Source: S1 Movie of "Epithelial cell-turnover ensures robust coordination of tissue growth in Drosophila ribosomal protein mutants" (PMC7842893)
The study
Minute flies carry only one working copy of a ribosomal protein gene. Their larval period is abnormally long, yet the adults look essentially normal. The authors study cell behaviour in the larval wing imaginal disc, mainly in the wing pouch, the oval region that becomes the adult wing blade.

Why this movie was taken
It is the wild-type control, to be compared with a similar movie of a Minute mutant (RpS3/+). The nub-Gal4 driver expresses the probe S/G2/M-Green in the wing pouch; it labels cells in the S, G2 and M phases of the cell cycle (green). A late third-instar disc was dissected out and cultured, and part of the pouch was filmed by confocal microscopy, as a single green-on-black panel. Frames were taken every 10 min, for a stated 7 h; the file has 31 frames, which at that interval would be about 5 h, so the exact span is unsure. No clock or scale bar is visible.

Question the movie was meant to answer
In the normal wing pouch, how many cells divide, and how long do they take from S/G2 to M phase?

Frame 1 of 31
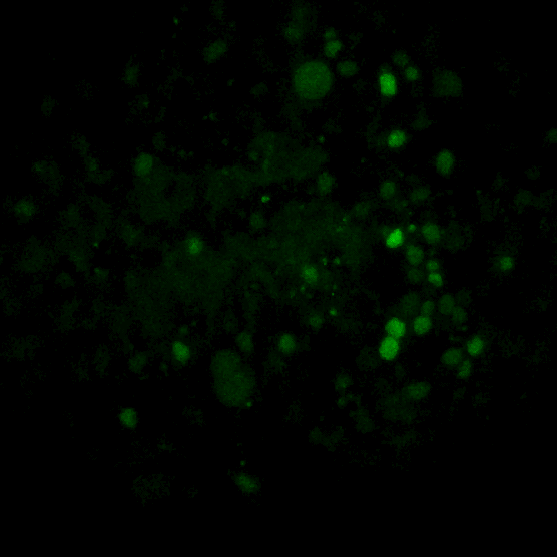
The wing pouch is a single-layered, pseudostratified epithelium of tall, thin cells whose nuclei sit at different depths. Its cells divide asynchronously, and in other work on this tissue nuclei move apically and the cells round up before mitosis. S/G2/M-Green, expressed through nub-Gal4, follows this cycle: Geminin-based probes of this kind build up in the nucleus from S phase and are destroyed through APC/C-driven proteolysis from late mitosis into G1. Following cells from bright nucleus to rounding and division should show how many normal cells divide and how quickly, as the baseline for the slow-growing Minute disc.

At the start, the pouch is a mixed population. Scattered compact nuclei carry the probe at very different levels, as expected if cells are at different points of S or G2, though nuclear depth also affects brightness. Dark areas probably hold G1 cells or nuclei outside the focal plane. One much larger, evenly filled sphere is probably a rounded mitotic cell whose nuclear envelope has broken down, letting the probe spread into the cytoplasm. A bilobed body on the opposite side of the field could be a dividing cell or two overlapping ones. The broad, faint patches might be flat peripodial cells or out-of-focus tissue. A single frame cannot settle these identities; later loss of signal or splitting would.

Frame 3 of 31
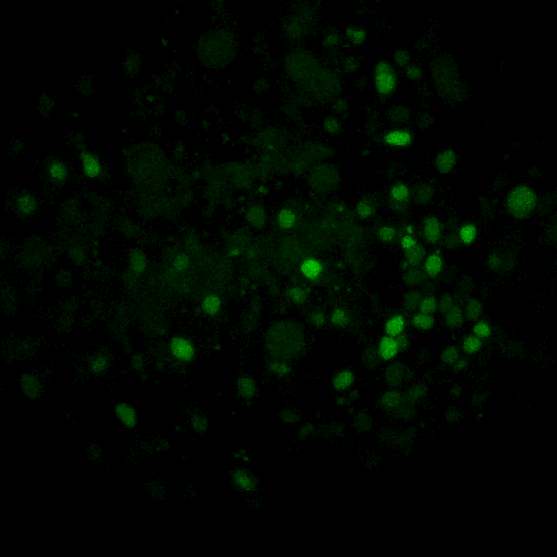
Several pouch cells pass through mitosis within about 20 min. The large sphere seen at the start was indeed mitotic: it stretches into a dim, two-lobed body, as expected for anaphase or cytokinesis with APC/C removing the probe. The earlier bilobed cell has faded from view within 10 min, fitting late mitosis, though leaving the focal plane could add to the loss. One faint patch near the first sphere also rounds up and then elongates, so it was a mitotic cell, not peripodial or out-of-focus tissue; the central haze remains unexplained.

Other cells are just entering mitosis. At four or so sites, a compact nucleus gives way to a broader, dimmer, evenly filled body, probably because nuclear envelope breakdown releases the probe into a rounding cell. A bright sphere at the pouch edge also appears within 10 min. Other nuclei, including one near the centre, brighten that fast too, more likely by moving into the focal plane than by new probe synthesis.

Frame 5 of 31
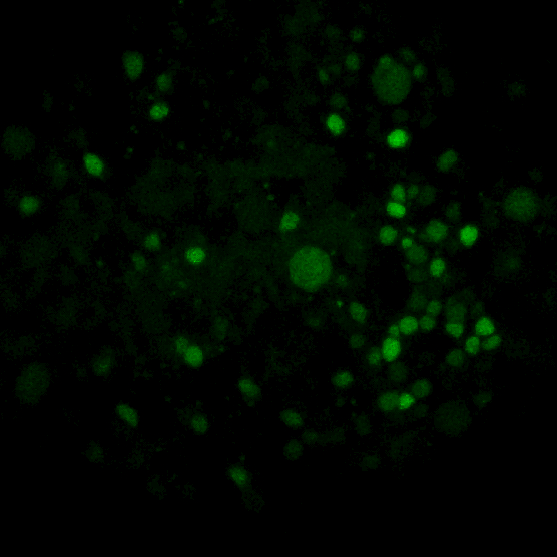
At least five more pouch cells enter mitosis here, and others leave it. The bright central nucleus first swells and dims, then within 20 min becomes an evenly filled sphere about twice as wide. This fits the nuclear envelope becoming leaky and the cell rounding up: the probe is being diluted through the cytoplasm, not yet destroyed. Since this is probably the nucleus that had just brightened, its jump in signal fits apical migration near mitotic entry; in late wing discs directed nuclear movement begins on average about 18 min before metaphase, together with rounding (PMC7342018). Near the pouch's upper edge another cell converts within 10 min, while a small neighbouring nucleus stays intact. Around the periphery three fainter cells also round up, probably partly out of focus; the lower-left one is full-sized in one frame and already oval and dimmer in the next.

The dim sphere below the centre and the elongated late-mitotic body fade away, as expected once APC/C triggers Geminin-probe degradation, though loss from focus could contribute. The sphere at the pouch edge persists but dims, so its rounded phase lasts at least 20 min. Most clustered compact nuclei change little, consistent with a slower S/G2, while others newly brighten, perhaps by moving into focus.

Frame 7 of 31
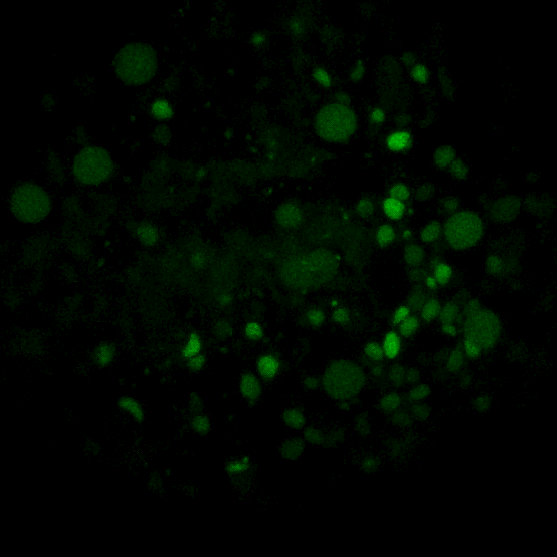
A burst of mitotic entry runs through the pouch: about eight cells become broad, evenly filled bodies, five within the first 10 min and three in the next. The cells are scattered rather than adjacent, so this is probably chance overlap of independent cycles. Most switch from a compact nucleus in about one frame, fitting fast envelope breakdown and rounding after a much longer S/G2. The exception is a faint cell at the pouch's lower edge, seen only as a dim round body for about 10 min and probably mostly out of focus. A nucleus above the centre is broadening and dimming, perhaps about to follow.

Earlier entrants now divide. The pouch-edge sphere elongates, then resolves into two dim bodies, probably daughters. The upper sphere becomes bilobed within 10 min and nearly vanishes in the next, as expected for APC/C-driven probe loss during mitotic exit. The central cell stays round for two frames before elongating, so normal rounding lasts roughly 10–30 min.

A few unconverted nuclei flatten or curve, one beside the faint round cell at the lower edge, perhaps squeezed by a rounding neighbour.

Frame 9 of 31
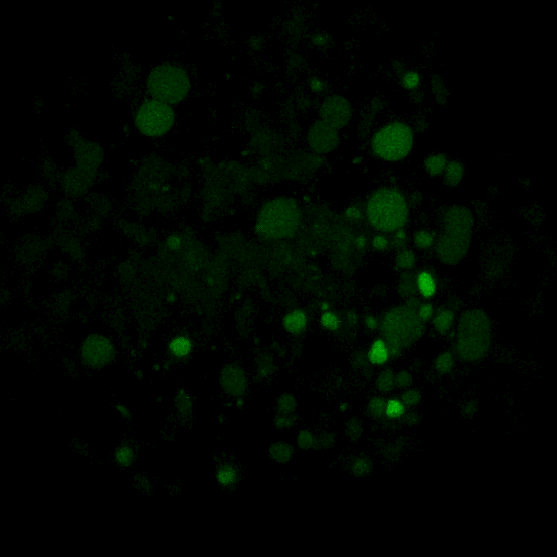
The cells in the mitotic burst now divide, and about six more enter behind them. All seven recent entrants elongate, become bilobed or dim: the upper-left and lower spheres do so within 10 min, most of the others in the next. This puts rounding to anaphase at roughly 10–30 min, as before. The upper-centre cell resolves into two smaller, dimmer, equal bodies, fitting daughters that share the probe as APC/C begins destroying it. The far-left cell has almost lost its signal.

The nucleus above the centre that was broadening does round up. Two others, in the upper right and right cluster, also convert; the cluster nucleus passes through a swollen intermediate, probably leakage during envelope breakdown. The adjacent upper-left spheres are not daughters: they arise one frame apart, one from a separate compact nucleus, and each is full mitotic size. The lower-left nucleus is swelling and dimming, perhaps next to enter. One flattened nucleus regains a compact shape, so such deformation can be reversible.

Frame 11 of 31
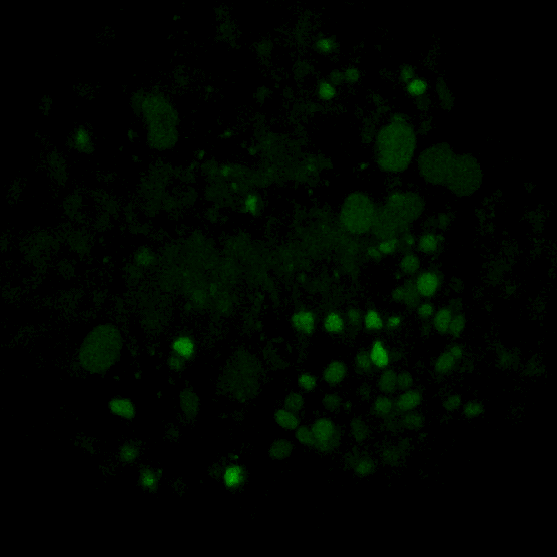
The pouch now clears the burst of divisions while about five more cells enter mitosis. Cells that were elongating or bilobed fade from view within 10–20 min, and the central sphere stretches, then disappears, as expected once APC/C destroys the probe. The upper-left neighbours elongate one frame apart, supporting their being independent cells.

In the upper right, two touching compact nuclei convert together into two joined round bodies, each near full mitotic size. This looks bilobed but is probably two neighbours entering mitosis, perhaps synchronised sisters, rather than one cell dividing. The swelling lower-left nucleus did become a full sphere, then began elongating 10 min later; a lower-centre cell also swells but stays faint. Beside the upper-right-centre sphere, a nucleus brightens and rounds up within 20 min.

The upper-right sphere stays rounded for at least 20 min, within the earlier range. More compact nuclei appear in the lower-right cluster, probably S/G2 nuclei moving into focus, with some probe accumulation possible. A bright nucleus there vanishes without visible rounding, so its fate is uncertain.

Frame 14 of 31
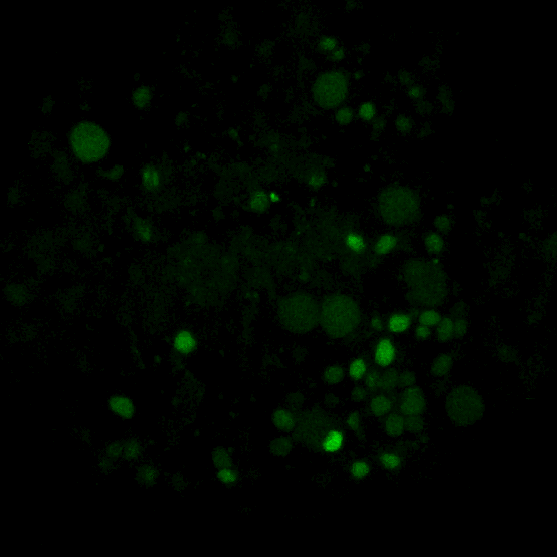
A second wave of mitotic entry follows as the previous cells finish. About eight pouch cells turn compact nuclear probe into evenly filled spheres over 30 min, at staggered times and mostly apart, as expected of independent cycles. The touching spheres below the centre are separate entrants, since each comes from its own nucleus and the right one swells first. At the upper left, a nucleus brightens and bends before rounding up, again fitting migration into focus just before mitosis.

Earlier mitotic cells fade within 10–20 min, probably through APC/C-driven degradation. The joined upper-right bodies vanish together within 10 min, so if they were neighbours they were closely synchronised; their combined size and signal would also fit one large dividing cell. The right-cluster entrant stays round for about two frames, then dims and becomes irregular, perhaps entering anaphase.

Several bright nuclei, including two at lower left, remain compact throughout, supporting a much longer S/G2. The intense nucleus beside a fading broad cell in the lower cluster is probably a neighbour moving into focus.

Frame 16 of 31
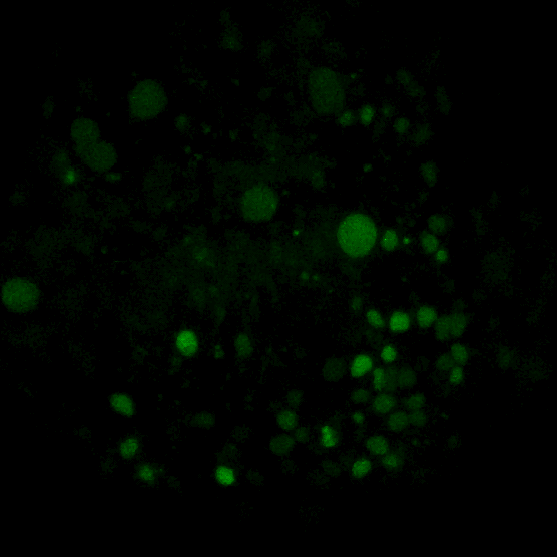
The pouch completes much of its second mitotic wave while four more cells enter. The two touching spheres below the centre each become dim and two-lobed within 10 min, along different axes, then vanish in the next. That strengthens the case for two independent neighbours, each dividing. The right-centre sphere follows the same course, and the lower-right one fades almost completely in 10 min, consistent with APC/C-driven probe loss, perhaps aided by daughters leaving focus. The upper-left cell elongates, then resolves into two equal lobes that still hold probe, probably early daughters. The upper-centre cell stays nearly round for another frame before elongating.

Of the entrants, the central nucleus rounds up first and remains spherical 10 min later. Its bright neighbour and the far-left nucleus pass through swollen intermediates before becoming full spheres, while the upper-left nucleus converts within one frame. Several lower-left nuclei remain compact, again fitting a longer S/G2. The intense lower-cluster nucleus dims and turns irregular without rounding; a focus shift or damage is possible.

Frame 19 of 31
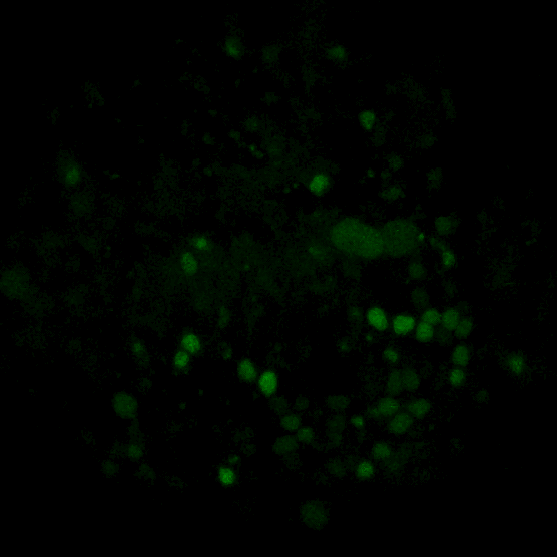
The second mitotic wave drains out of the pouch, and few cells replace it. The divided upper-left cell loses its signal within 10 min, and the upper-centre cell nearly does. The upper-left, far-left and central cells stay round until about 10 min in, become dim and elongated or two-lobed in the next 10, then fade, the far-left one to a haze, fitting APC/C-driven degradation. The bright neighbour of the central cell stays spherical for at least 20 min before elongating, again within the earlier range.

The dim sphere now touching it is not its daughter: an adjacent compact nucleus dimmed and broadened first, so this cell is a new entrant. A faint cell in the lower cluster also swells, elongates and disappears, and a dim body broadens at the pouch's lower edge, probably another entrant. A lower-left nucleus is broadening and dimming, perhaps about to round up; it has been compact for at least 80 min before this.

Other compact nuclei brighten within 10 min, some only briefly, suggesting movement through the focal plane. Many clustered nuclei stay compact, so S/G2 cells are still present. Entry has slowed to about one cell per 10 min, against about three earlier. This could be chance, but dissected wing discs are known to lose mitoses within hours in culture (PMC4159298), so failing culture is at least as likely.

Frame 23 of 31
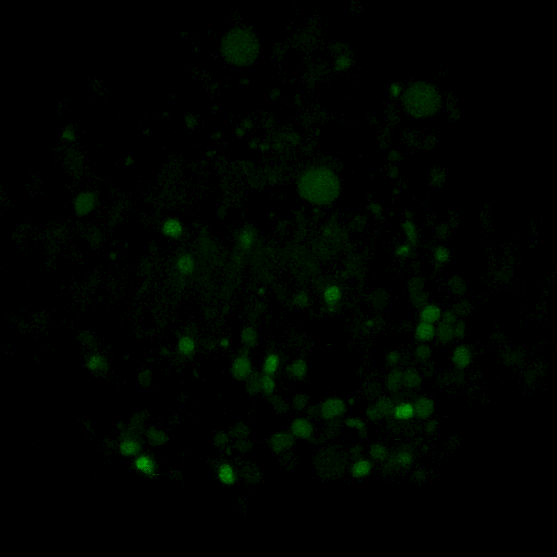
Mitotic entry continues at a modest rate, with about five pouch cells entering over 40 min against about fourteen during the early burst. Culture has therefore slowed but not stopped division, if culture is the cause. The broadening lower-left nucleus does become a sphere, which holds for about 10 min, then fades to a faint irregular body and is gone 10 min later, fitting APC/C-driven probe destruction. Followed back, it stayed compact for at least 80 min before rounding, a lower limit for its time in S/G2. The two touching central cells also elongate, dim and disappear within 20 min, and the dim lower-edge body rounds up, then fades.

The top and upper-centre nuclei pass through swollen intermediates before forming full spheres. The upper-centre nucleus flattens first, then needs about 20 min to round up. The upper-right sphere has only a faint precursor, so its nucleus was probably out of focus. All three remain rounded 10 min later. In the lower cluster, a nucleus gives way to a broad, very dim body, probably another entrant. A nucleus at the left is swelling, perhaps next.

Below the centre, a bright nucleus elongates, dims and ends beside a second compact nucleus. Without rounding or probe loss, this is more likely a neighbour moving into focus than division.

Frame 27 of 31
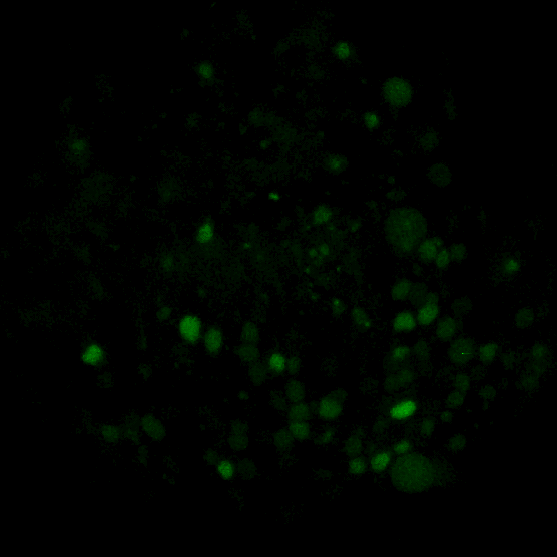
The pouch clears the three divisions under way and replaces them with a smaller, staggered set of about four, so mitotic traffic continues late in culture. The top sphere vanishes within 10 min. The upper-right sphere fades to a trace and the upper-centre one elongates and dims, and both are then lost, fitting APC/C-driven probe destruction at mitotic exit. The left nucleus that was swollen rounds up fully, holds for two frames, elongates, and is almost gone by 40 min, a complete passage at the usual pace. Between the upper-centre and upper-right cells, a faint nucleus broadens into a dim sphere and fades again within about 30 min, probably another passage partly out of focus.

Right-centre and lower-right nuclei convert into full spheres in one frame and remain round 10 min later. The lower-right sphere outshines its dim precursor, so that cell probably also moved into focus. An upper-right nucleus and one in the right cluster are now swollen, perhaps next.

The intense right-cluster nucleus stays compact throughout, again fitting a long S/G2. Two lower-left nuclei dim without rounding, more likely by sinking from focus than by dividing.

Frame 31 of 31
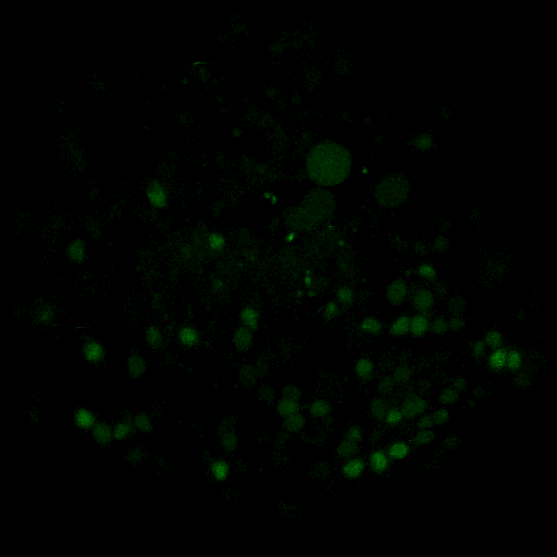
The pouch is still cycling at the end of the recording: five cells finish mitosis and three enter. The right-centre sphere becomes two-lobed within 10 min and is gone in the next. The lower-right and two upper-right cells dim and disappear over 20–30 min, fitting APC/C-driven probe destruction. The swollen right-cluster nucleus becomes a full sphere, then a faint spread-out body, and is lost, all within 30 min.

Above the centre, two compact nuclei become spheres one frame apart. The first stays round for two frames, then elongates and dims; its neighbour remains round at the end. A third nucleus to their right dims and swells before rounding up. These passages support the 10–30 min rounded phase.

The intense right-cluster nucleus shrinks and dims without rounding, probably sinking from focus. Many nuclei remain compact, so S/G2 clearly outlasts mitosis, but nuclei drifting through focus make its full length hard to measure here.

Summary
The wing pouch is a pseudostratified epithelium whose cells divide asynchronously. S/G2/M-Green accumulates in nuclei from S phase. At mitotic entry the nucleus swells and dims, and the probe then fills a sphere about twice as wide, as expected when the envelope becomes leaky and the cell rounds up. The sphere elongates or becomes two-lobed, then fades, probably because APC/C degrades the probe, although loss of focus may contribute.

Taking 10 min per frame, mitotic entry was fastest at about 50–80 min (14 cells in 40 min) and still high to 130 min (13 in 50 min). From 140 min to the end it ran at roughly half that rate or less, about five cells per 40 min, with no clear recovery. Cells usually stayed round for about 10–30 min, and their signal was mostly lost 10–20 min after they elongated. Some nuclei brightened or bent just before rounding, fitting apical migration. Many others stayed compact for long periods, consistent with a longer S/G2.

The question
The movie answers it partly. My tally is roughly 60 mitotic entries, or about 50 if the faintest bodies are left out, nearly all followed by elongation or fading where the cell could be tracked. It is approximate because only part of the pouch is in focus and two separable daughters were rarely seen. Frames 5–9, 11–16 and 21–31 show the passages best.

Conversion from compact nucleus to sphere takes one or two frames, and the rounded phase lasts 10–30 min (about 14–42 min if the recording really lasted 7 h). The full time from S/G2 to M is not resolved: nuclei drift through focus, few can be followed from first probe appearance, and the probe does not separate S from G2. A lower limit is visible: one lower-left nucleus is compact for at least 80 min (frames 10–18) before rounding up, and a right-cluster nucleus appears to stay compact for about 150 min without dividing. A comparison of mitotic timing with the Minute disc needs the same cell-by-cell tracking in the other movie.

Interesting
1. Mitotic entry slows. I count about 38 entries by 130 min but about 22 in the remaining 170 min, more than chance readily explains (p about 0.001 if entries are independent; about 0.004 without the faintest). Culture is a likely cause, since dissected wing discs lose mitoses within hours (PMC4159298). Over the movie, however, the total signal falls by about half and detectable compact nuclei drop from about 90–110 to 60–70, so bleaching or focal loss may hide some cells. Detectable nuclei also decline in the companion Minute movie, from about 160 to 90. Confidence in the slowing is good, in its cause moderate. Varying the light dose and culture medium, and fixing discs at intervals for phospho-histone H3, would separate these.

2. Touching neighbours sometimes enter mitosis within a frame of each other (upper left, frames 7–9; probably upper right, frame 10; below centre, frame 13; above centre, frames 28–31). They could be sisters that kept synchrony, or neighbours that coincide by chance. Confidence is low. Clonal labelling, longer lineage tracking and comparison with randomised positions would distinguish these.

3. Compact probe-positive nuclei persist in the right and lower-right cluster, while mitoses are spread more widely. These cells could be in a prolonged G2, perhaps near the dorsoventral boundary, where proliferation is patterned differently from the rest of the blade (PMC5155522), or simply at a favourable depth. Confidence is low. Full z-stacks with Wingless staining, EdU and a Cyclin B marker would separate these possibilities.

